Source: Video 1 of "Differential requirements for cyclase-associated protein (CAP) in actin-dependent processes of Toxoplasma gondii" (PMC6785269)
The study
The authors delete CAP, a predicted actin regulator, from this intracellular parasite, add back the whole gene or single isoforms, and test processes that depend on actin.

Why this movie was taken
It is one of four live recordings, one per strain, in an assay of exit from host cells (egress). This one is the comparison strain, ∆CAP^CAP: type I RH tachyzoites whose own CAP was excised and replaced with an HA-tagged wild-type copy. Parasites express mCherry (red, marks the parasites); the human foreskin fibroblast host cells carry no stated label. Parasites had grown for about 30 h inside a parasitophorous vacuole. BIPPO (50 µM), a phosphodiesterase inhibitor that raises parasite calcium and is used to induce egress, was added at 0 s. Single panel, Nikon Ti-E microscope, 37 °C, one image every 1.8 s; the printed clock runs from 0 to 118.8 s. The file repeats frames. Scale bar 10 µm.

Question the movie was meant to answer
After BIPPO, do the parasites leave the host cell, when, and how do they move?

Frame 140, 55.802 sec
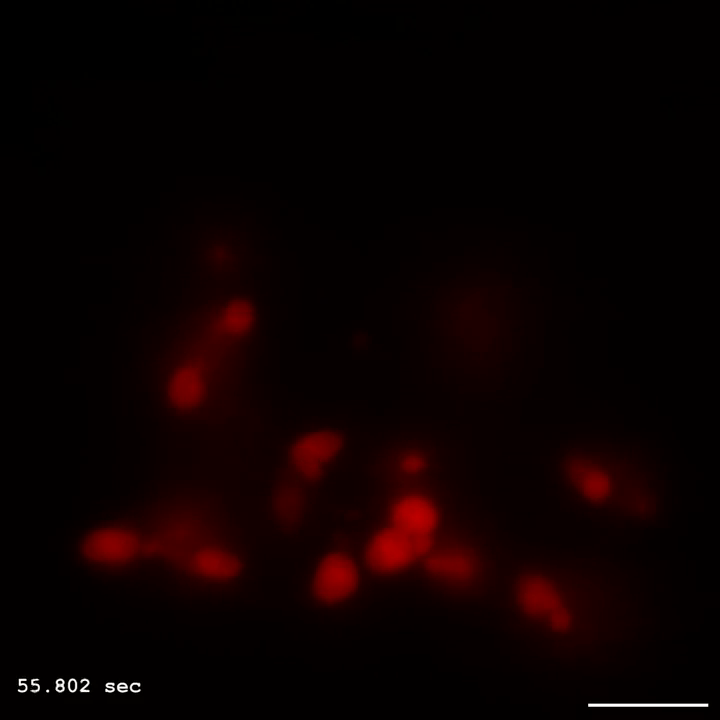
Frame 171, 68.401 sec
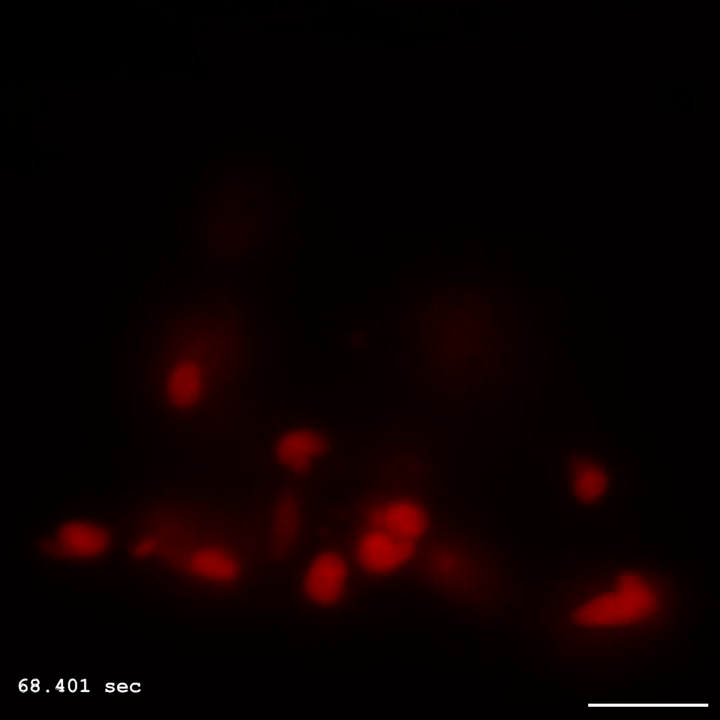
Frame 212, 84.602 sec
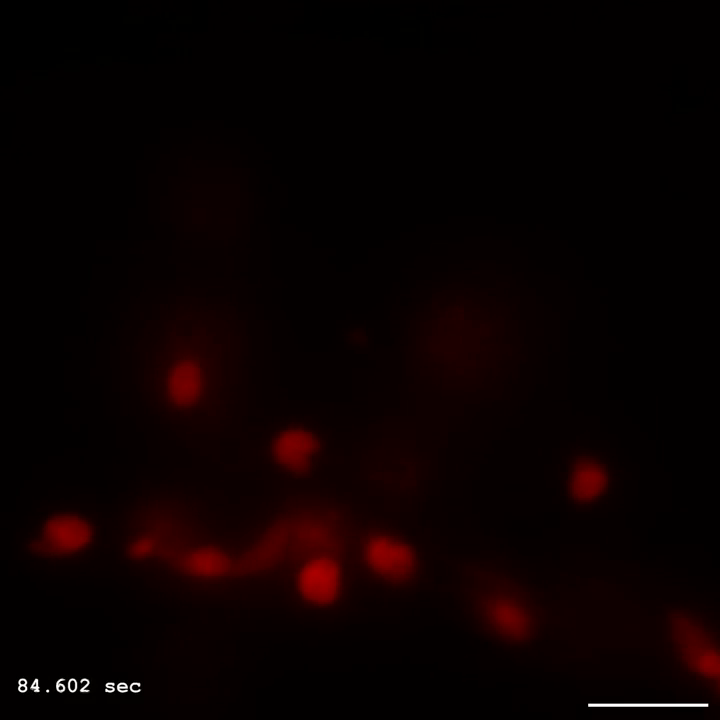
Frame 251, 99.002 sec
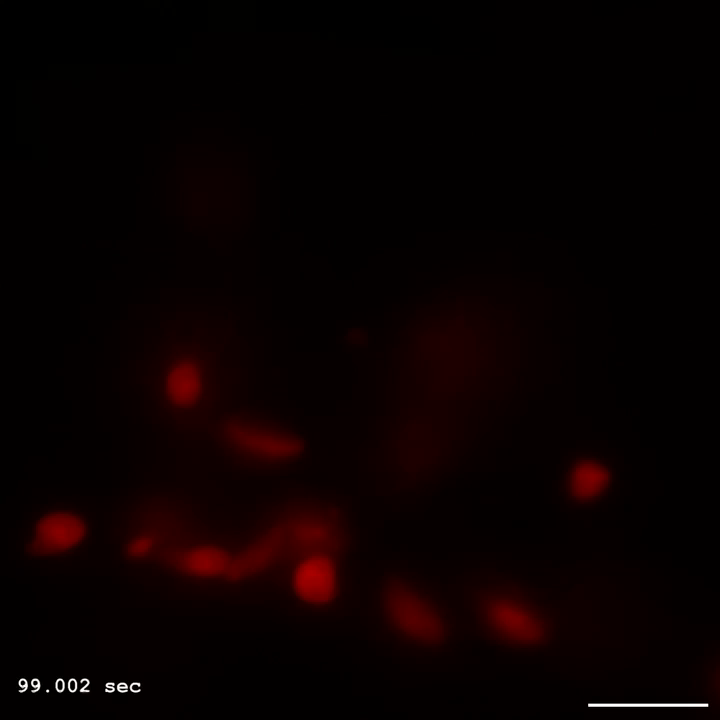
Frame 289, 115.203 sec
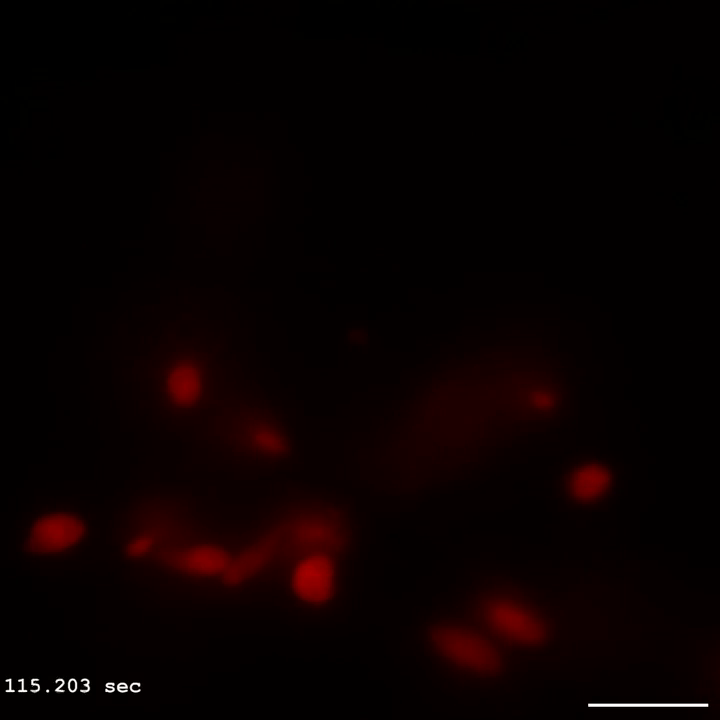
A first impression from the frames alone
A small bright knob stays at the fixed waist after the parasite that passed it has moved away. Seen: a parasite's tip appears about 46.8 s, swells into a full body by 55-61 s and moves outward. From about 61 s a separate small knob sits near where its waist had been, next to a diffuse body, and hardly moves until 118.8 s. The notes explain the first passage but not this lasting knob. Inference: (a) a second parasite entered the same opening and stalled, plugging it for nearly a minute; (b) a piece of the first parasite's rear was pinched off in the ring; or (c) it is only the in-focus tip of a tilted cell. Shared use of one exit, or loss of cytoplasm during squeezing, would both add to the picture of one opening per parasite.

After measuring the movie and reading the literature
Small knob is probably a second parasite's tip
After one parasite squeezed out of the host cell, a small bright knob stayed near where its waist had been; it is best read as the in-focus end of a second, tilted parasite that followed and stopped there, although no membrane was labelled to show that they shared an opening.

The tests this claim most needs, a membrane label and a z-stack, do not exist for this movie. What follows concerns one knob in one event.

After BIPPO, a parasite of the lower group leaves to the left. Its tip shows at 45 s and swells in front of a dim saddle that stays at x about 144 px to 50 s, although its height shifts by about 10 px by 54 s. When it has moved off, a small knob remains nearby. The observation is real: the knob resolves at 55.8 s and persists over about 35 unique exposures.

The knob does not visibly break off the first cell. It resolves as the outer end of a streak joined to a diffuse body, advances outward by 0.7-0.8 µm until about 77 s, and more than doubles in fitted amplitude as a dark gap opens behind the first cell. It then moves only about 0.2 µm in 41 s. The reader's ideas (a) and (c) therefore merge: a second, tilted parasite followed and its end stopped there.

Several measurements do not help this reading. The knob's fixed window falls before it rises, probably because the first cell's halo leaves it. The haze loses more light than the knob gains. Between 70 and 77 s the first cell's box loses about as much as the knob window gains, although over 61-77 s it rises. The light balance is only qualitative. Before about 52 s the second body is not separable from the first cell's blurred rear. The final position is 0.2-0.4 µm from the early saddle in x but 0.8-0.9 µm in two dimensions.

A shared opening is not shown. Two other places in the same movie give a knob with haze, one of them a whole cell seen sinking out of focus. Of two passages examined closely, one left no knob. Plugging, and why the follower stopped, are untested.

In three other movies there is no exact repeat. Two have related events: in Video 4 a knob becomes a whole waisted parasite; in Video 3 a parasite is held at a neck and an unexplained ball persists. One movie per strain allows no strain comparison.

The paper uses the videos only for movement away from the host cell, and Figure 4D plots egressed vacuoles. The nearest opened paper reports a residual body left behind at egress; another describes constriction during invasion. What is left as new is at most this one event. Interest is low.

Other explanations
(1) A tilted cell with one end in focus, with no opening involved: about 0.45 (this is the part of the 0.8 without a shared opening). For: 2 other knob-plus-haze pictures in the same movie, away from this site; one is a whole in-focus parasite near (270, 440) that sinks into haze, the other near (543, 400) has fitted flux 16-27k from 111.6 s (fits of the first are unstable). Against: it lies within about one body width of the earlier waist; a path bending into focus explains that too. (2) A piece pinched off the first parasite's rear: about 0.12. For: it arises right behind the rear; between 70 and 77 s the lead box falls about 3.3k while the fixed knob window rises about 3.2k. Against: a dark gap already separates them then; over 61-77 s the lead box rises about 7k while the knob window rises about 5k; the knob is joined to the haze and moves from it. A small fragment formed at 55.8-57.6 s, when the images overlap, is not excluded. (3) Residual body left behind (as in PMC5375643): about 0.05. Against: the knob appears outside the original vacuole outline; a static dot near the upper vacuole's centre fits better. (4) Compression, repeated frames, drift or scaling: about 0.03. It persists over about 35 unique exposures while the lead cell moves; drift was judged by eye against static cells, not measured.

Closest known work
Nearest opened: PMC5375643, Periz et al. 2017: in ionophore-induced egress the F-actin network collapses and the residual body is left behind. Same: live induced egress, material staying after exit. Differs: residual body in the vacuole, not a knob near an exit waist. PMC6893294 (opened): body and nucleus narrow at a ring junction during invasion. Same: constriction at a fixed site. Differs: entry, not exit; no follower in the passages read. PMC2563030 (opened): enzyme relocation at egress; no constriction in the passages found. PMC6372287, PMC4711953, PMC6294395, PMC8265663: search openings only, not opened. Left as new: at most one event in which a second tachyzoite's end stops near the first one's exit waist. Constriction of egressing tachyzoites at host membranes is a recollection, not checked. The six searches cover titles and abstracts only.

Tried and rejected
Pinch-off as the main account, with the contrary 70-77 s numbers given under rivals. Repeated frames and saturation. Estimating the haze as one parasite by flux: not usable, neighbour halo fills the box. Transverse width at the waist: too contaminated to show true narrowing. Fits of the sinking-cell control and of the Video 3 and 4 objects are unstable in several frames; only positions and appearance are used. An upper-left passage (about 36-56 s) left no lasting knob.

